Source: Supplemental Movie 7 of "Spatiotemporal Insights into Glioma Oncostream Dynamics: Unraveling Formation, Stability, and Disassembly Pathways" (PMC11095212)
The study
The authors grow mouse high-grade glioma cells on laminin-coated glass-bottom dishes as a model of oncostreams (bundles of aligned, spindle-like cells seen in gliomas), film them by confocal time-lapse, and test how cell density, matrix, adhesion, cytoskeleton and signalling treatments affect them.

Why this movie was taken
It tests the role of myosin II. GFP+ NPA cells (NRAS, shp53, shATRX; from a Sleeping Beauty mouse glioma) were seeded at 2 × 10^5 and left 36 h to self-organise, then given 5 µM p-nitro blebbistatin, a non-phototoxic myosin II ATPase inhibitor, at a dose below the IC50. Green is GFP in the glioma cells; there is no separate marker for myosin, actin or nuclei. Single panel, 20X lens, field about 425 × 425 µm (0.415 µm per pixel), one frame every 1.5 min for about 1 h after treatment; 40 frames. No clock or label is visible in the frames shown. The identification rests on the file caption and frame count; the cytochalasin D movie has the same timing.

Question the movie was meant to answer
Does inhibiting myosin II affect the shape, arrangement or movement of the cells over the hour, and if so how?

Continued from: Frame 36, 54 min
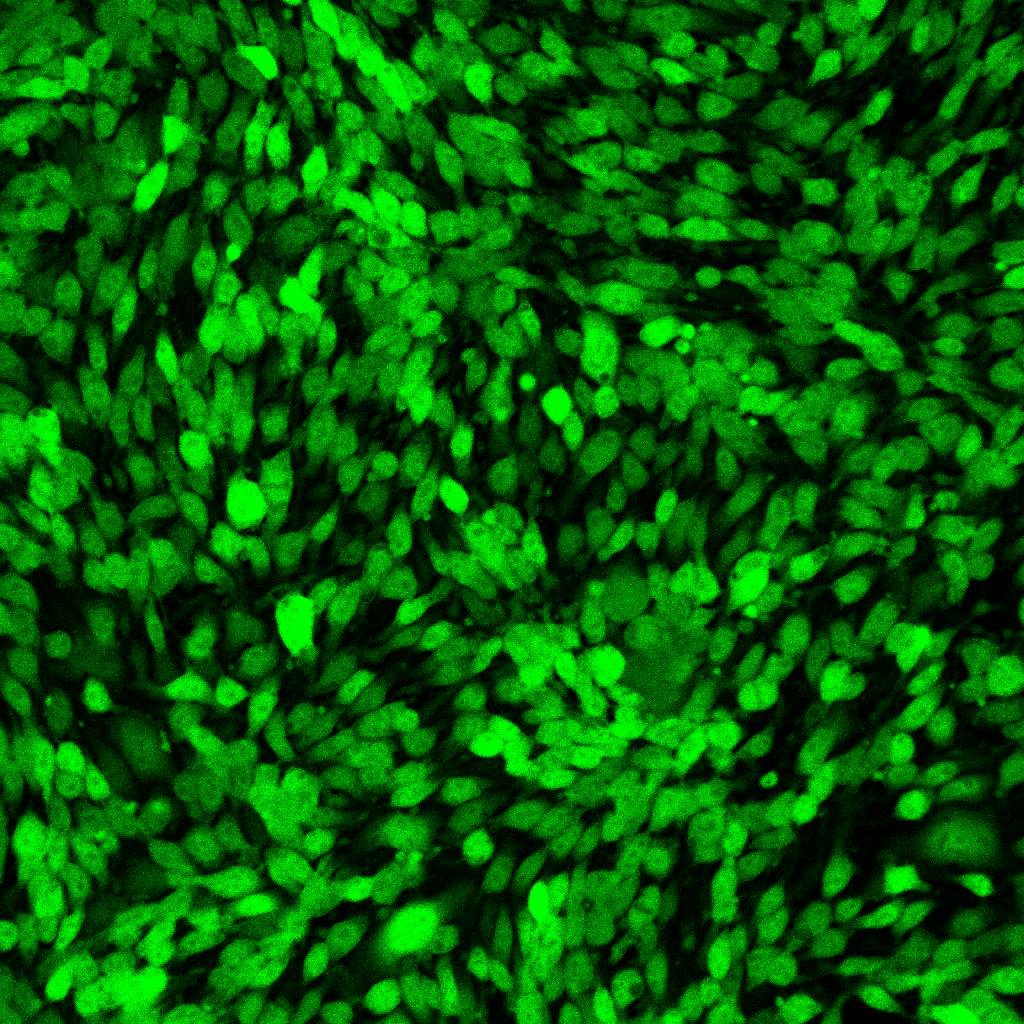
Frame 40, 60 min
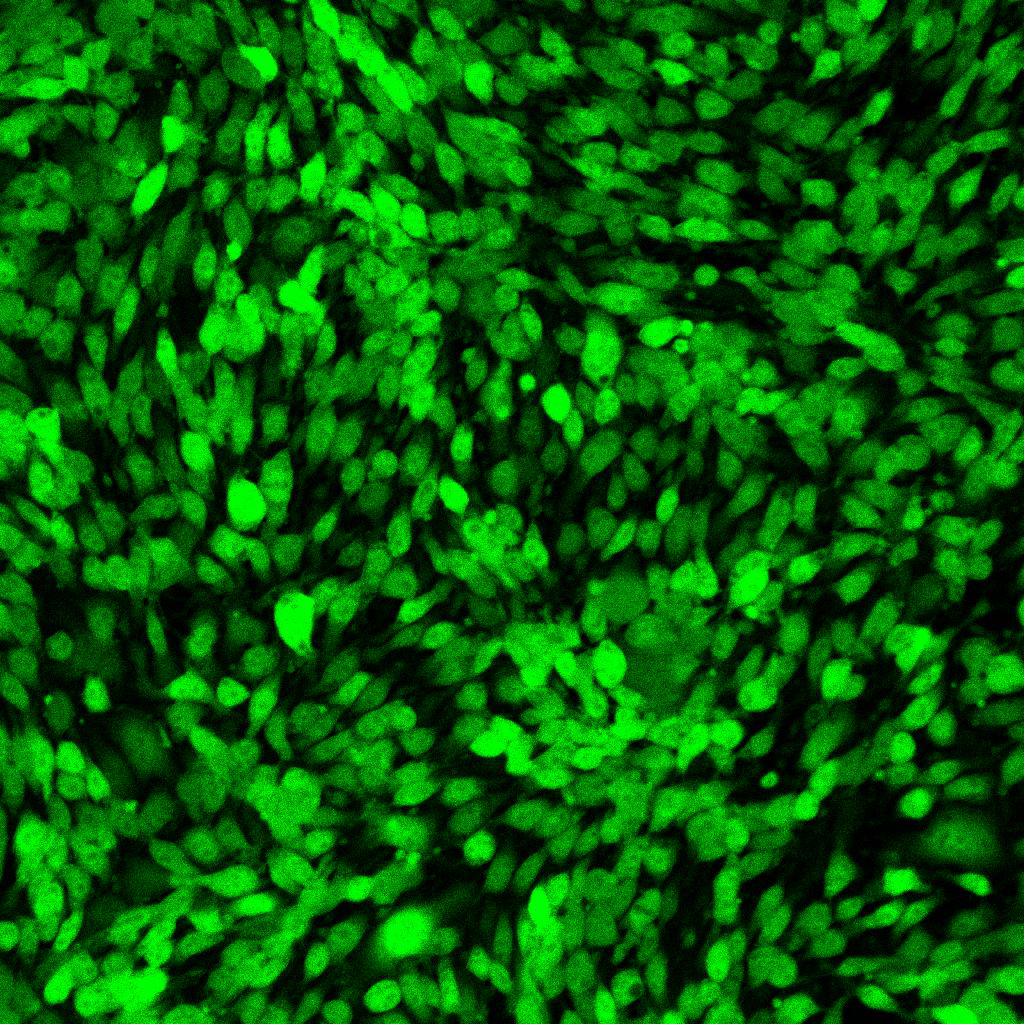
The sheet ends the hour at its plateau: streams keep their directions and most cells keep their neighbours, but many cells are now oval, and only about one profile in five is at least twice as long as wide. In the upper-right stream the compacted cells form a rosette-like cluster around a gap, a modest local loss of parallel packing. Near the central junction, a bright rounded cell becomes narrower with a more pointed upper end, probably through small changes in attachment or pressure from neighbours. The ragged cell left of centre is now smooth with a short lower tail, still attached, and the hazy dome has not divided.

Across the movie, the cells under 5 µM p-nitro blebbistatin shorten and part within about 20 min, yet the streams do not dissolve. Faint strands still span some clefts, so bodies have retracted further than some of their thin processes. Steric packing and remaining laminin adhesion can probably hold the existing pattern for an hour with reduced contractility, but residual myosin activity is not excluded. Adhesion loss from the drug is a plausible cause of the shortening, although a response to handling is not ruled out. Whether myosin II helps build streams is untested, since they formed before the drug.

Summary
These glioma cells begin as a crowded, aligned sheet. Neighbours pack flank to flank, laminin adhesion probably anchors them, and myosin II normally tensions the cortex, loads adhesions and retracts rears. At 0 min, long spindles form streams that meet at angles, with broad cells at some junctions. By 8 min many cell bodies look more compact, and by 15 min they are clearly shorter, with dark clefts between flanks. Clefts grow from about 6.5% of the field to 14% at 15 min and 17% at 23 min, then almost level off near 18%. Cells pull apart in the plane while faint strands still bridge some clefts. Stream axes turn only slightly and most neighbours stay together, so the sheet neither flows nor scatters. Later changes are local: upper-right cells gather into a rosette-like cluster from about 38 min, rounded bodies appear beside one spindle by about 34 min, a small body takes a hook shape by 46 min and fills out again by 54 min, and a bright ragged cell becomes smooth with a short tail by 60 min.

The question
Partly. Shape changes most: between 0 and about 20 min the cells shorten and part, and profiles at least twice as long as wide fall from roughly a third to a fifth. This is in-plane retraction, although focus may add to it. An untreated culture in the same study does not open clefts in its first hour, and a cytochalasin D culture does, which supports an actomyosin cause. Those are single, separate cultures with no matched vehicle, so handling is not excluded. Arrangement largely survives: streams remain recognisable at 60 min with their axes turned by about 7° or less in most aligned areas, though the texture is less sharply aligned as cells shorten. Local displacement falls from about 0.9 µm per 8 min at first, which includes shape change, to a steady 0.6 µm by 23 min; no pre-drug frames show whether migration slowed. Myosin II activity was not measured, so incomplete inhibition remains possible, and stream formation was not tested.

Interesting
1. The cells compact early and then plateau (0–31 min), leaving faint strands across clefts, whereas in the cytochalasin D culture clefts keep opening through the hour. Blebbistatin dismantles mature focal adhesions in fibroblasts (PMC3396643), so the cells may lose grip and recoil until remaining adhesions hold. Confidence that cells retract is high; in myosin II as the cause, moderate to low. Adhesion and membrane markers with z-stacks, vehicle, inactive enantiomer and washout would test this.

2. Large, dim, smooth-edged bodies persist near the central junction from 0 to 60 min, much wider than nearby cells. They could be giant or multinucleate tumour cells, which may form fixed obstacles where streams meet. Confidence is low to moderate, since GFP shows no nuclei. DNA and membrane labels, then mapping alignment around them, would test this.

3. A bright cell cluster in the upper left contains a round, GFP-excluding hole from 0 to 60 min. It could be a vacuole, an engulfed neighbour or a gap between cells. Confidence in its persistence is high, in its identity low. Lysosomal and membrane dyes with mixed-colour cells would distinguish them.

